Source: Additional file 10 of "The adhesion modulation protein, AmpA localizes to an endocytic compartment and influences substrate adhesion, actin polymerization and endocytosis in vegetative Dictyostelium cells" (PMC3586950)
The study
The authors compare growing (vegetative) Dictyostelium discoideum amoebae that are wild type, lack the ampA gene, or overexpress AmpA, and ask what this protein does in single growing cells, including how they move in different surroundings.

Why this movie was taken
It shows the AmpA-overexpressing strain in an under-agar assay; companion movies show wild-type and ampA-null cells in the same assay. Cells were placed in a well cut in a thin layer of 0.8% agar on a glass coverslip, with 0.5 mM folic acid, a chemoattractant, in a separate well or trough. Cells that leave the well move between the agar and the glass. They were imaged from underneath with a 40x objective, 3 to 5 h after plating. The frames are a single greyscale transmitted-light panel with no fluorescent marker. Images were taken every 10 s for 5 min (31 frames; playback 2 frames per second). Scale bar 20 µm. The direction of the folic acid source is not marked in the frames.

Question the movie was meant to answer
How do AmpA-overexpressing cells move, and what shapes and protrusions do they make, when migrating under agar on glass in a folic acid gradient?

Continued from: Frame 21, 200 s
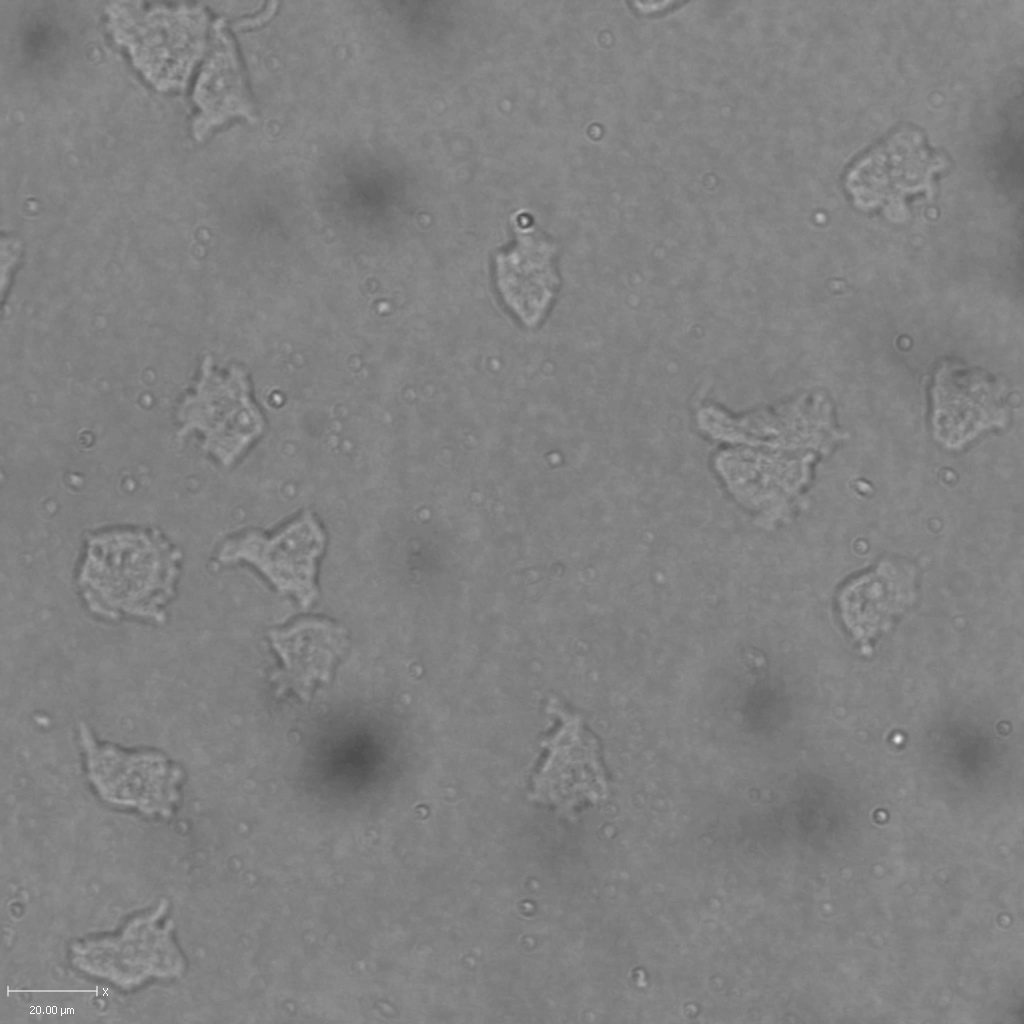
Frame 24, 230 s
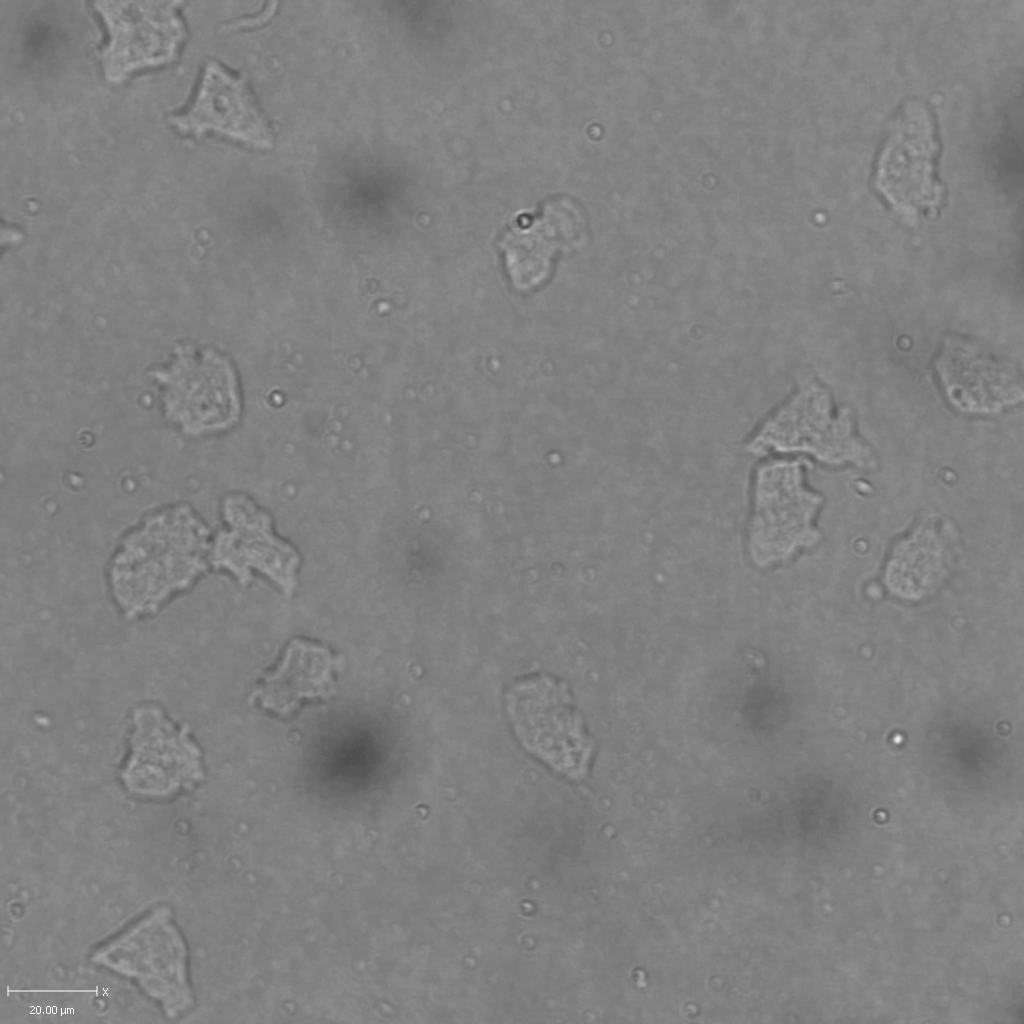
The cells are settling several of their polarity contests. The bottom-centre cell clears the knobs beside its rear and becomes a smooth oval; its narrow tip broadens while the rear advances about 8 µm, so the old heading wins. The upper-right cell likewise elongates and sheds most knobs, probably as contractile cortex suppresses side projections.

The upper-middle cell, whose tip ran into a particle fixed in its path at 200 s, pushes out beside it instead: a small protrusion at 210-220 s becomes a broad, smooth, granule-poor lobe by 230 s while its pointed rear shortens. Its heading swings toward that side, perhaps because of the obstacle. The lobe could be a bleb or a thin, actin-driven pseudopod; 10 s sampling cannot separate them. The cell at mid-right travels about 13 µm and leaves behind a round particle that already lay in its path before it arrived.

Contacts stay temporary. The mid-left cell meets its lower neighbour at 210 s, parts by 220 s, then meets the left cell's cleft front. The upper-left pair separates, and the formerly overlapping pair now meets only along a sharp boundary, effectively excluding fusion. Headings remain mixed.

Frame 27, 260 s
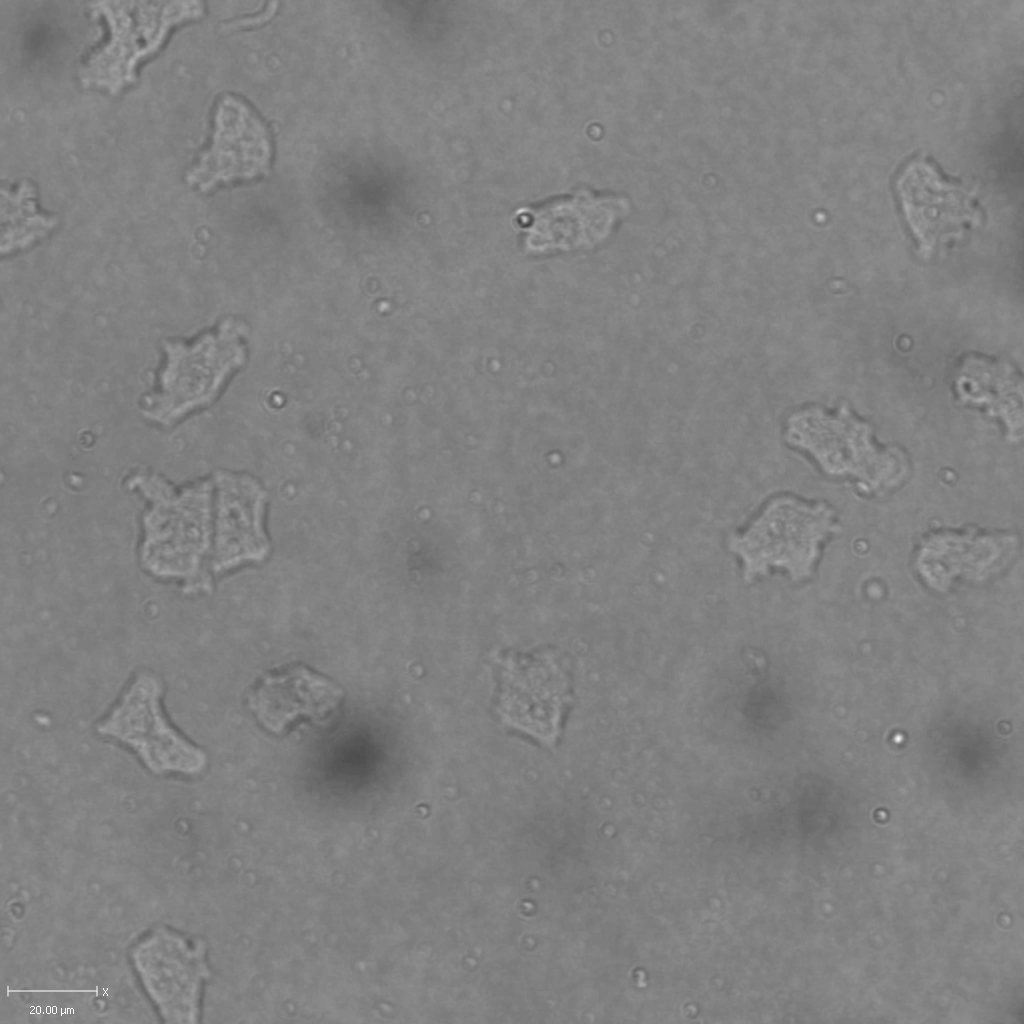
The cells can build a broad contact without stopping their remodelling. The mid-left pair, joined only at narrow points at 230 s, zips together by 240 s. By 260 s they share a straight boundary a little over 20 µm long, while the left cell grows a new arm at its free margin whose tip reaches a small resting particle. The straight boundary probably reflects two tense cortices pressing together, perhaps with some adhesion; fusion is not shown. The formerly overlapping pair instead parts by 250 s, as two intact cells.

At upper middle, the clear lobe wins: granules fill it, the old tail is withdrawn and the front gains about 10 µm, so it became a working front however it formed. The cell thereby works its way past the particle that lay in its path. The upper-right cell breaks out knobs along one flank opposite a smooth edge, and the bottom-centre cell regains a ragged front while holding its course at about 16 µm/min.

Neighbours still head in widely different directions, so a folic acid bias remains unproven.

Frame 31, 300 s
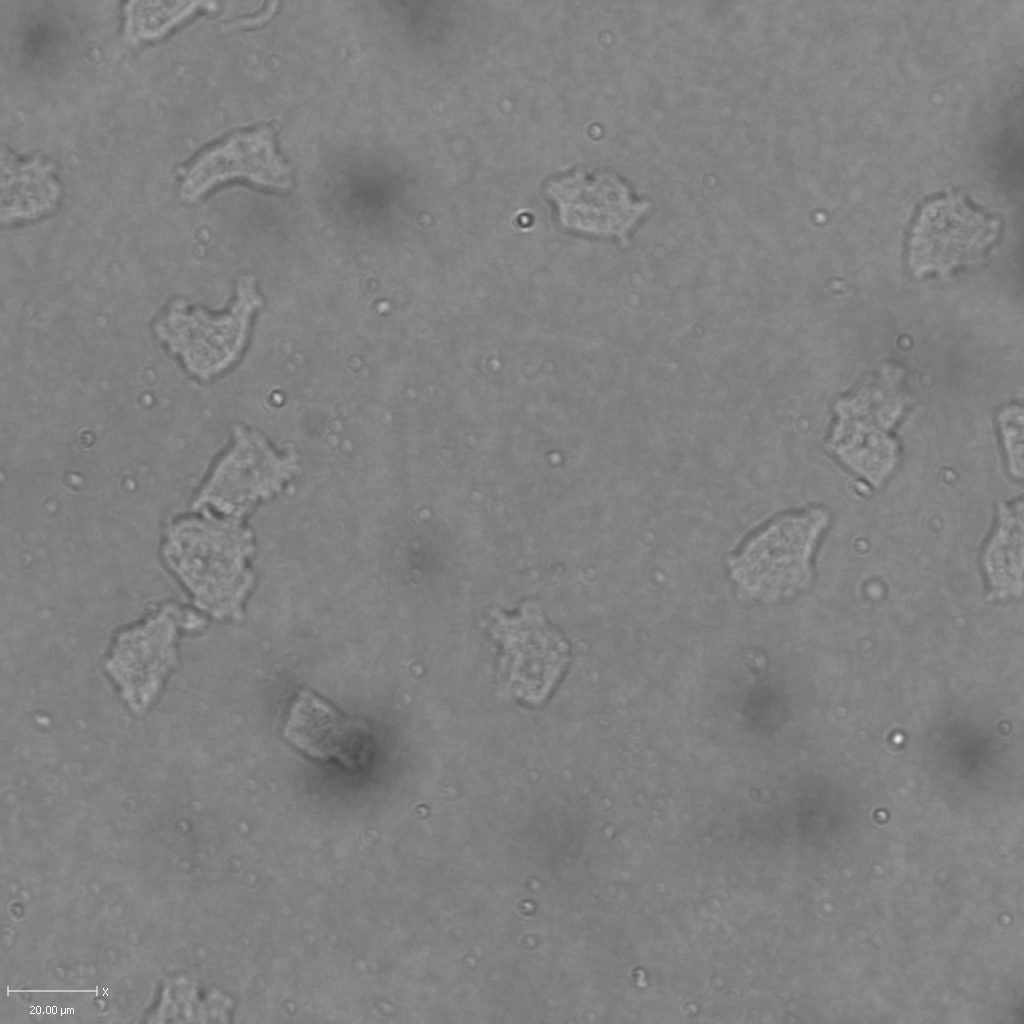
The cells end the movie as they began, fast and constantly reshaping, and even a broad contact does not hold them. The mid-left pair shears along its boundary: the right-hand cell slides past, the contact shrinks steadily, and by 300 s they touch only at their ends. Its partner withdraws its free arm by 280 s. The cell below travels about 17 µm in 40 s and meets that partner through a small process. Any cell-cell adhesion therefore seems to yield readily to traction.

One member of the former overlapping pair turns toward a new ragged front, while the cell above the mid-left pair splits its front into two arms opposite a smooth edge, probably where myosin II tension dominates. The upper-middle cell loses its single leading lobe and becomes spiky yet keeps going, so that shape of front was temporary but its course was not.

Bottom-centre keeps its heading at about 14 µm/min, while other cells head elsewhere, so these frames show no shared folic acid bias. Most separate cells have held a fairly straight course for a minute at a time despite all the reshaping. Attributing this behaviour to AmpA needs the companion strains, and blebs versus actin-driven knobs remain unresolved.

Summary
Growing Dictyostelium amoebae crawl under agar by building protrusions, gripping the glass and drawing in the rear. Actin assembly and myosin II contraction probably drive this, but neither is labelled here. The cells reshape their fronts every 10-20 s, yet most separate cells hold a fairly straight course for a minute at a time: over 60 s the net distance is typically about 0.94 of the path. By 40 s several have travelled 7-15 µm. The leading margin is more ragged than the trailing one in about 70% of steps, although smooth cells can move just as fast. At 70-120 s new lobes arise beside old fronts or at opposite ends, sometimes before old ends withdraw. Long arms are won and lost at 160-200 s, and a clear lobe becomes a working front by 260 s. Contacts form and part, including a boundary over 20 µm long that shears almost away by 300 s.

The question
The movie answers the question partly. It clearly shows fast, fairly persistent crawling with flexible fronts: separately tracked cells move at a median of about 15 µm/min, and the bottom-centre cell covers about 80 µm net in 300 s. A few cells, mainly in the crowded mid-left, turn or trade arms with less progress. Shapes range from compact and knobby (0 s) through branched or hooked (150 s) to smooth ovals (230 s) and crescents (300 s). Protrusions include knobs, spikes, long arms and broad lobes. Net headings are too spread to show a common direction and the source is unmarked, so chemotaxis cannot be judged. Sampling every 10 s without an actin marker cannot separate blebs from actin-driven protrusions.

The companion movies give medians near 10 µm/min for ampA-null and 7 µm/min for wild-type cells, if their frames are also 10 s apart. That fits faster movement with excess AmpA, but it rests on one field per strain, and the wild type was filmed at higher magnification.

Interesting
1. The upper-middle cell meets a fixed particle at 200 s, then forms a smooth, granule-poor lobe beside it by 230 s, which fills and leads by 260 s. A bleb may have been converted into a working front, or it was a thin pseudopod from the start, and the obstacle may have triggered the turn. The event is clear, the mechanism uncertain. Imaging F-actin and membrane several times per second would distinguish the first two.

2. Cells slide along broad contacts without staying joined (260-300 s). Weak cell-cell adhesion or strong traction could explain this; I am confident of the sliding only. Contact lifetimes across the three strains, with traction measurements, would test it.

3. Cells crawl over small particles and leave them behind. Most stay put, but the mid-left ring shifts 3-4 µm while a cell covers it (about 110-180 s). The cell probably dragged it without keeping it. I am sure of the shift, less of its cause. Fluorescent beads, imaged in three dimensions, could separate dragging from brief uptake and release.

